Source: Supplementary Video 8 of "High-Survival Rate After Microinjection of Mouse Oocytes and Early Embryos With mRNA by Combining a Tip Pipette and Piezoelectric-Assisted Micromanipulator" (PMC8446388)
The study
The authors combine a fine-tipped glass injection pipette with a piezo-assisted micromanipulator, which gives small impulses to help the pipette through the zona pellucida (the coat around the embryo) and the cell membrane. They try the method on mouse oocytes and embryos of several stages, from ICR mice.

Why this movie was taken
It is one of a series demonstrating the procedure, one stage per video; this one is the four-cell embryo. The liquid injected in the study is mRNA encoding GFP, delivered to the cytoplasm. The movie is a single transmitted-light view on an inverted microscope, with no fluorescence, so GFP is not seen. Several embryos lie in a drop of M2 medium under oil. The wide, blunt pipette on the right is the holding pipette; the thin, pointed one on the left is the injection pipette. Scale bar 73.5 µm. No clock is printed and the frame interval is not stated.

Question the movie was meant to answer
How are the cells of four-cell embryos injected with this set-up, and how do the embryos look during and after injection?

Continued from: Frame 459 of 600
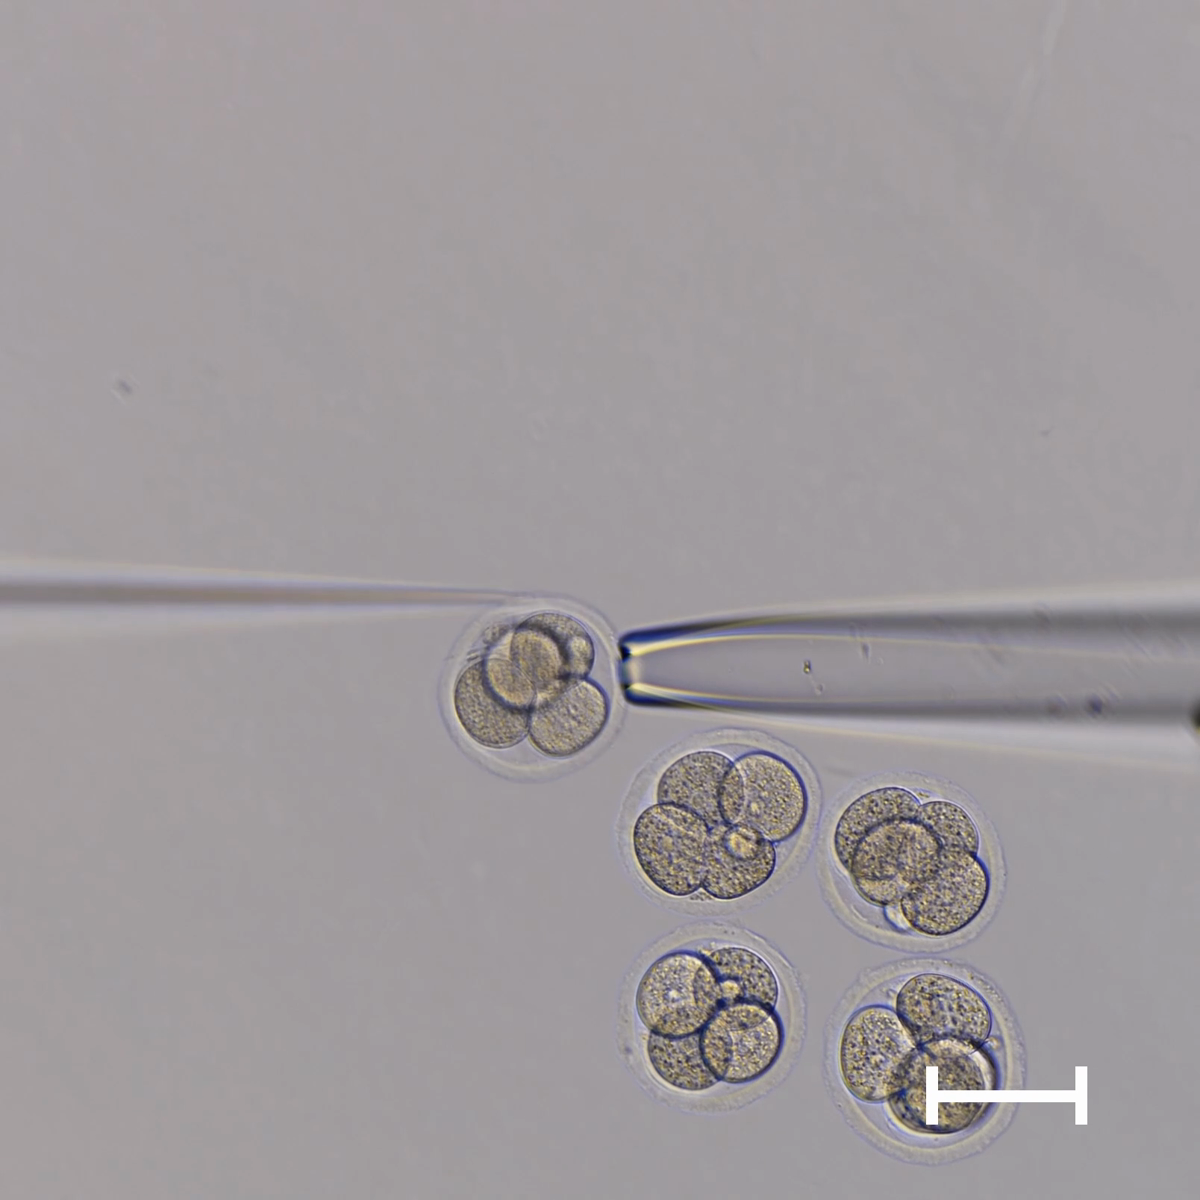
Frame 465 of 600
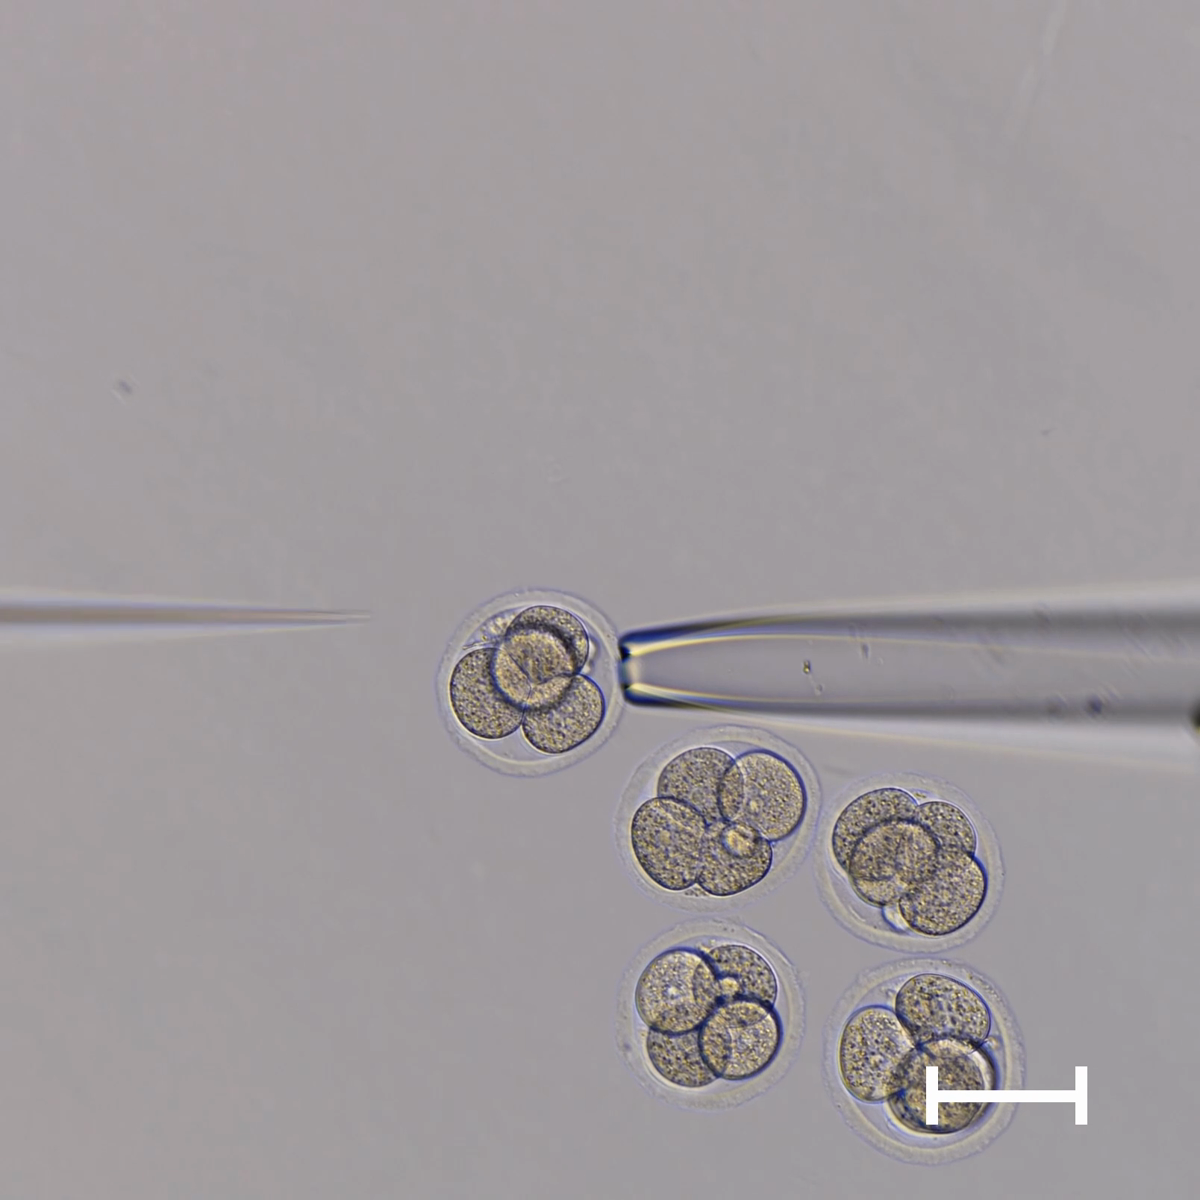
The fifth embryo is let go and recaptured before any visible entry, probably an attempt to reorient it. It jumps away from the holding pipette by about one embryo diameter, pauses with its cells turned and overlapping differently, then returns just as quickly. A pulse of outflow followed by suction from the holding pipette would explain the abrupt trip better than a push from the injection pipette, which stays along its upper side and then backs away.

The net turn is small: one blastomere still lies across the upper cell, above the side-by-side lower pair, while the small body beside the upper cells has become less distinct. All the cells are again round, granular and sharply outlined, so the earlier softening was motion or focus, and the extra outlines during transit came from blending. The weak pre-compaction contacts thus survive flow as well as rolling, probably because the zona carries the drag and suction. The four handled embryos remain intact.

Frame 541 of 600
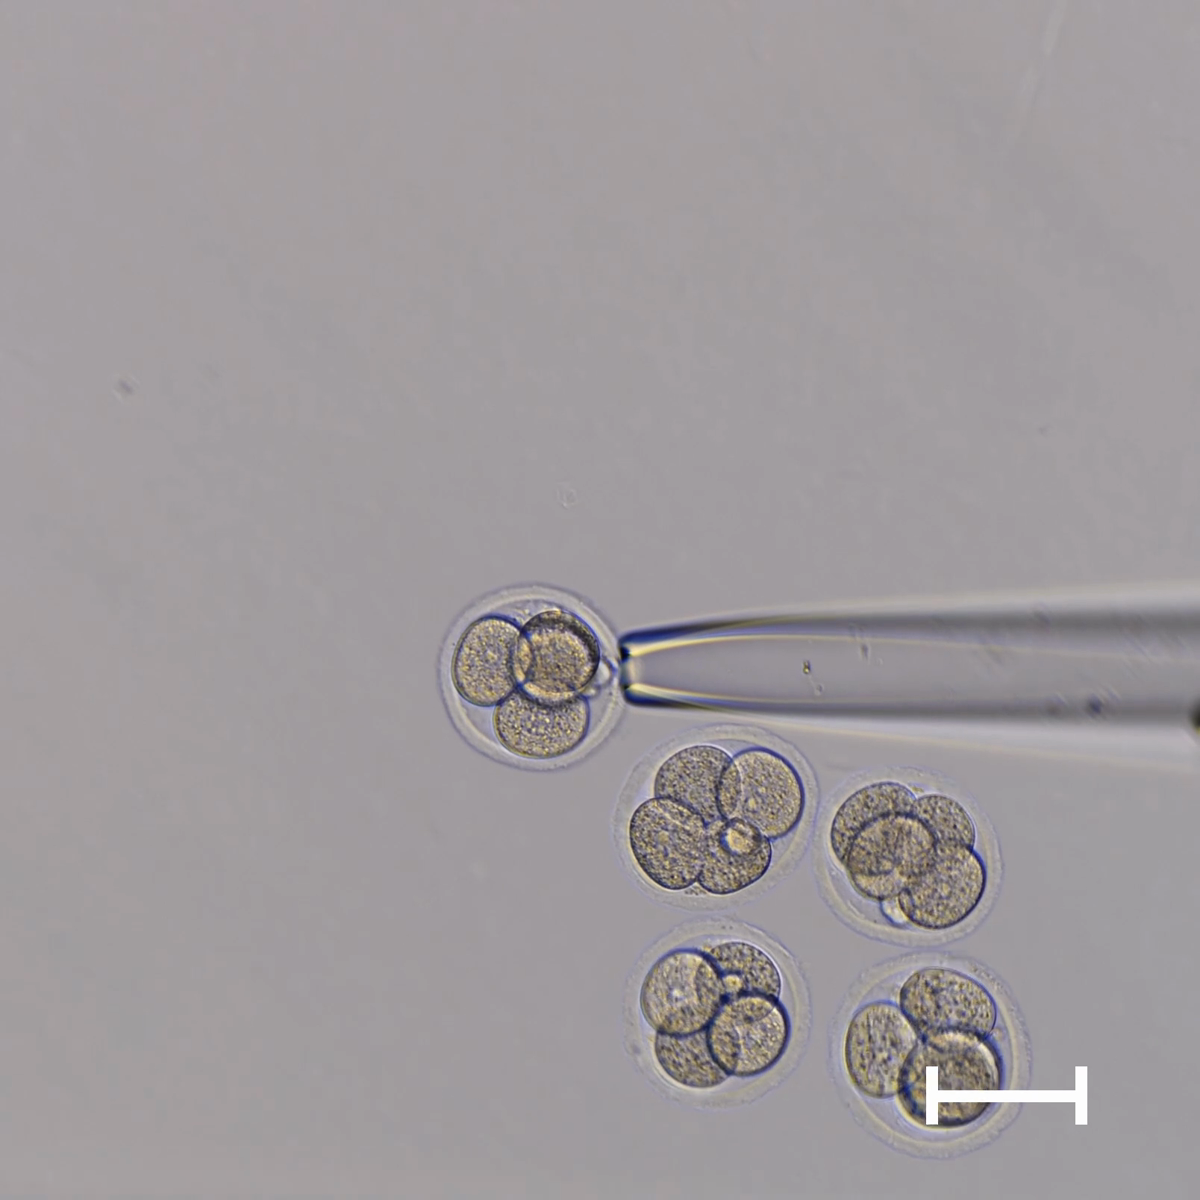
The fifth embryo has now been rolled and its lower blastomere probably injected, and it comes through the pipette's withdrawal without visible injury. The turn came first and quickly: the side-by-side lower pair gave way to a left cell, a lower cell and an overlapping pair beside the holding pipette, the contacts holding as before. The tip then met the coat at the lower left, crossed it slowly, and pressed the lower blastomere's left edge inward by about 4 µm.

Late in this long contact, with the shaft still in place, the cell's edge slides back along the pipette and its granules rearrange while those of the neighbours stay put. The cell then broadens from about 38 to 40 µm. Because the broadening starts before the tip leaves and the left cell does not widen, a membrane breach with a little fluid entering explains it better than a roll of the embryo. A change in cell shape could contribute, so this width does not give the volume, and mRNA itself cannot be seen.

The tip then leaves the field altogether. The zona stayed round, with no lasting dent. The lower cell's edge is sharp and its cytoplasm granular, with no leakage, so the puncture has probably sealed. The pale nucleus in the left cell remains distinct. The four embryos handled earlier barely moved and show no delayed lysis.

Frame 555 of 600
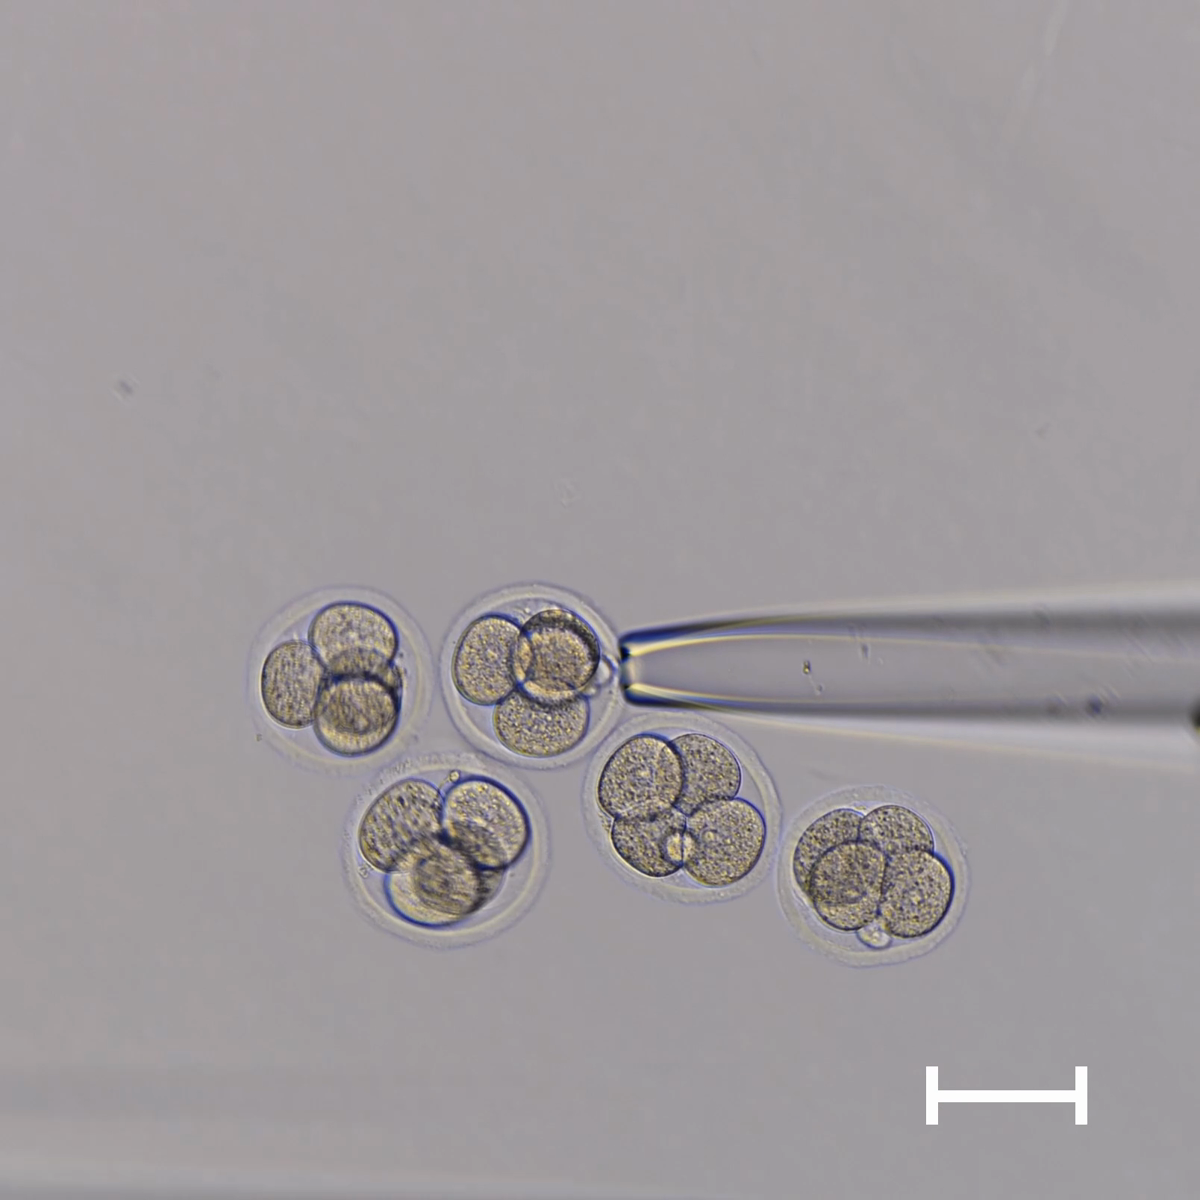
The five handled embryos are being gathered around the holding pipette, probably to be viewed together, and the fifth shows no delayed injury. Its lower blastomere keeps the same breadth, sharp edge and granular cytoplasm throughout. The earlier slight broadening was therefore not the start of progressive swelling, as might follow an unsealed membrane, though this still does not prove delivery.

The injection pipette returns in quick sweeps separated by rests. The two lower embryos are carried left and upward, one ending beside the fifth and the other below it. The embryos nearer the holding pipette also shift, probably through flow and contact between coats; the fourth turns clockwise with its small body. The third rolls, so its crossed pairs give way to a different overlap, explained by viewing angle rather than cell rearrangement.

At rest, the blastomeres are again rounded and granular, without lysis or compaction, so their membranes and the zona's shielding have withstood another round of handling.

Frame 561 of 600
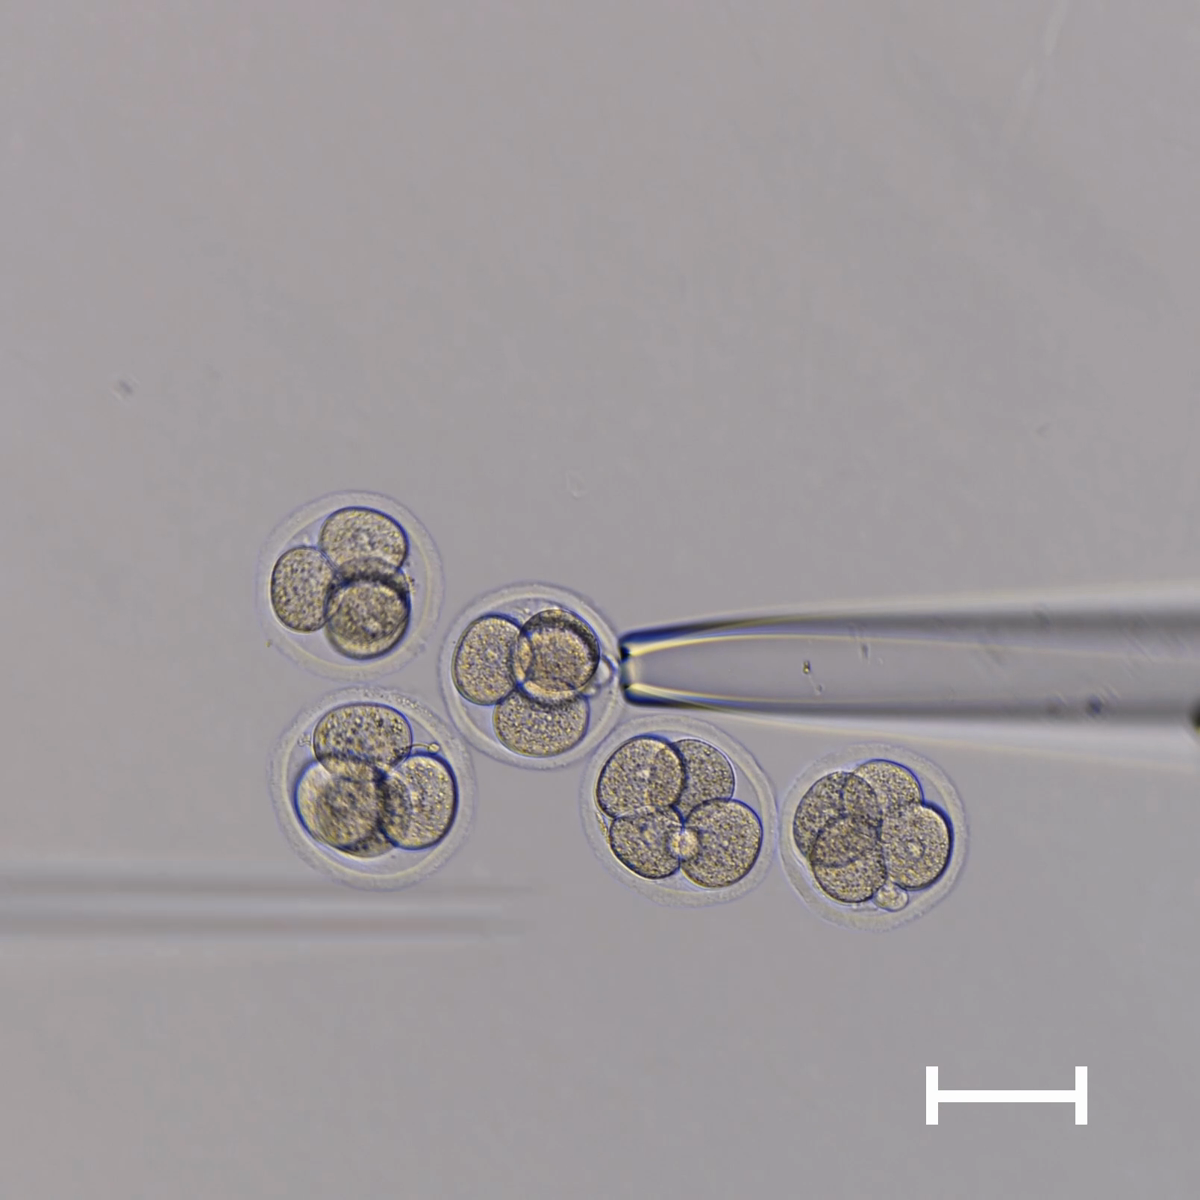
The five embryos are still being grouped, and their cells ride inside the zona without visible injury. The embryo farthest along the holding pipette moves first. It rises and rolls slightly as the out-of-focus injection pipette comes up from below, its small body swinging a little counterclockwise and its left cells overlapping more; the extra outlines on the way come from motion, not division. The two embryos on the far side then move abruptly. The upper one rises about one cell diameter with its arrangement unchanged, while the lower one shifts left and turns clockwise by roughly 50°, its cells and the small body beside them going round together.

This shared rotation suggests that the blastomeres turn with their coat, which probably takes the push before the weak contacts do. The fifth embryo barely moves, and its lower blastomere shows no delayed swelling. At rest, every embryo has rounded, granular cells, and nuclei remain visible in some. Membrane integrity therefore appears to hold, though mRNA delivery and later development cannot be judged here.

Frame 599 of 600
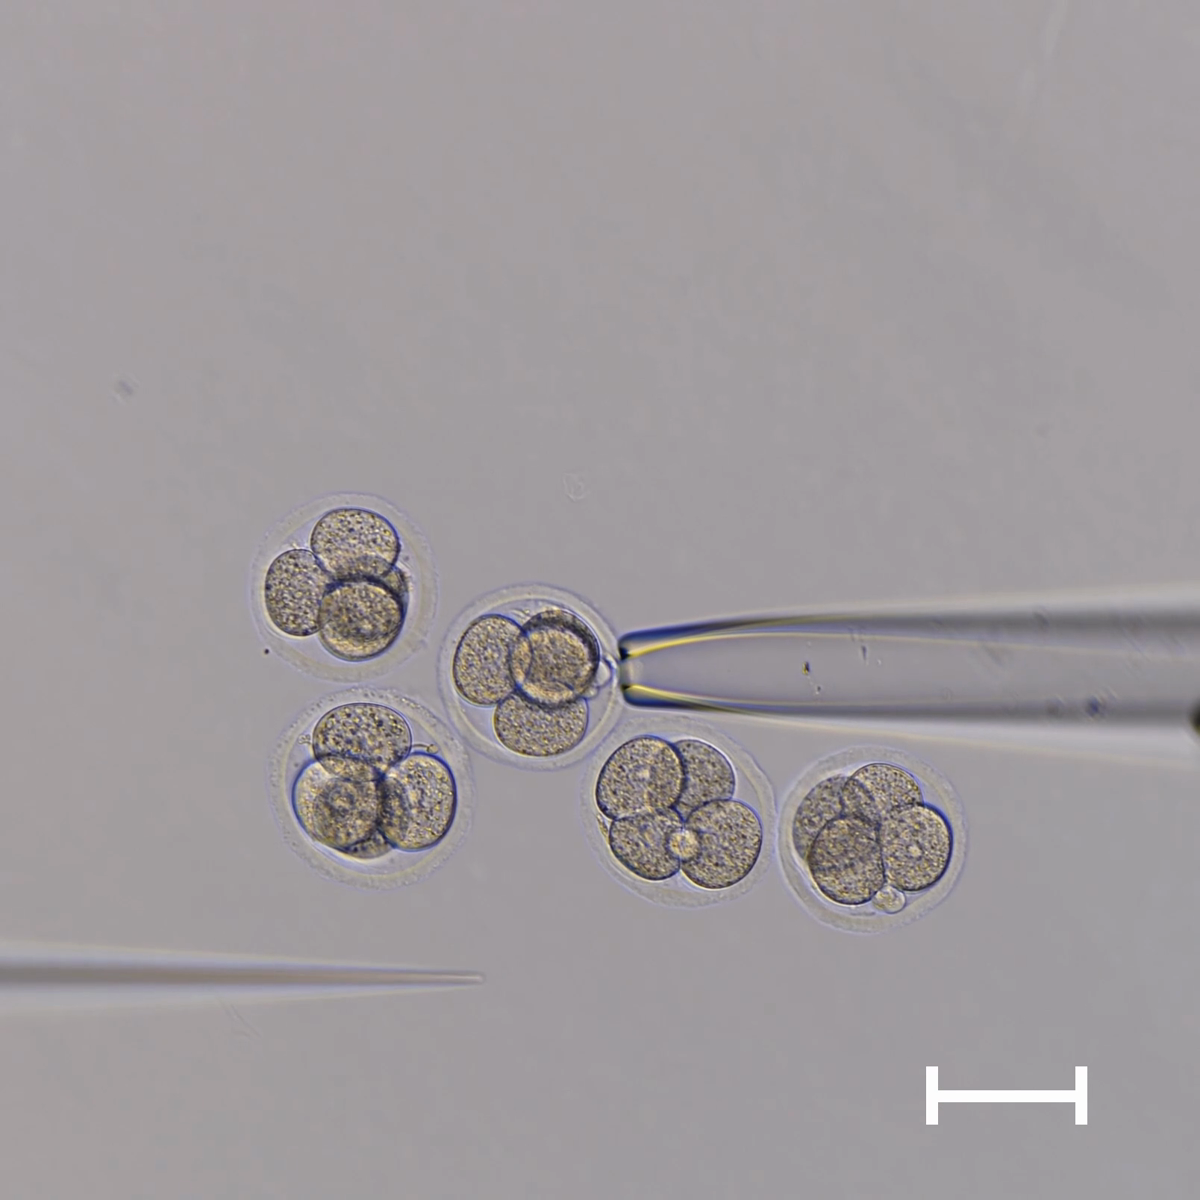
The five handled embryos end the movie grouped and at rest, each still a set of separate, uncompacted blastomeres inside its zona. The injection pipette drops away at the start and stays clear, so the cells are now undisturbed. Only the upper far-side embryo drifts slightly outward, keeping its cell arrangement. Nuclei grow fainter in its upper cell and clearer in the lower neighbour's left cell, which reflects a small focus change rather than nuclear breakdown or re-formation.

No cell swells, empties or leaks, including the fifth embryo's lower blastomere, the most recently targeted. Any punctured membranes have therefore probably sealed well enough to hold osmotic balance, and the coats remain round despite probable narrow holes.

Across the movie, one likely entry was seen in each embryo, so any GFP would probably mark one cell and its descendants rather than the whole embryo. Immediate survival is supported for all five, but translation of the mRNA and later development would need fluorescence and culture.

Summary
Each four-cell mouse embryo is a cluster of separate, uncompacted blastomeres inside a zona pellucida, which takes most of the handling force. Injected mRNA needs only cytoplasmic ribosomes, but each cell's membrane confines it, so the pipette must cross both coat and membrane and the cell must reseal. With no clock, timing is by frame number.

Five untouched embryos start the movie (frame 1). Each is held, rolled until its cells spread out, and entered once through the zona. The tip first pushes the chosen cell in by several micrometres. Then, with the shaft still, the cell's edge slides back along it and its granules shift more than in its neighbours: the first embryo at about frame 78, the second at 201, the third at 304, the fourth at 416–419 and the fifth at 529–532. This is the likely moment of membrane breach and injection. The coats bend slightly and recover (fourth embryo, 380–388), and withdrawal drags out no cell. The handled embryos are then gathered (541–561) and end at rest with rounded, granular blastomeres (599). No lysis, progressive swelling, compaction or division is seen, so the punctured membranes have probably sealed.

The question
The movie answers this largely. It shows the procedure clearly: the holding pipette steadies the embryo, rolling presents a blastomere, the tip crosses the zona, presses on the cell, probably breaches it and withdraws (frames 36–88, 166–206, 264–308, 378–420, 478–535). It also shows that all five embryos look intact afterwards; frame 599 can be compared with frame 1.

The piezo impulses, the fluid and the mRNA are not visible. Breach and fluid entry are inferred from the recoil of the cell edge, the sudden granule movement and, in the fifth embryo, a broadening from about 38 to 40 µm. One likely entry per embryo was seen, so whole-embryo labelling is not demonstrated. GFP expression and later development lie outside this movie.

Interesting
1. The blastomeres usually turn together with their zona (frames 143, 433, 561). Friction, cell processes or a tight fit may couple them, despite visible perivitelline space. The coat is not a perfect shield, though: suction drew one blastomere into a cone, which later rounded up (108–131). I am fairly sure of the shared turning, unsure of the cause. Marking zona and membranes while rolling embryos at controlled rates would measure any slip.

2. Four-cell arrangement may differ between embryos: the third shows crossed pairs, while the fourth looks flatter at 459 and 599. This could reflect the orientation of second cleavages, which other work has linked, with debate, to later cell fate (PMC5062000). Confidence is low, because rolling changes the view. Three-dimensional imaging and lineage tracing would test it.

3. Granules move inside the target cell before any lasting size change: the fourth embryo's cell ends no wider, the first about 1 µm wider and the fifth about 2 µm wider. Small, variable volumes would explain this: a 5% volume gain widens a 40 µm cell by only about 0.7 µm. I am fairly confident of the breach, less so of the volumes, because cell shape also changes. Co-injected dextran, a membrane-impermeant dye outside and calcium imaging would separate delivery from resealing.

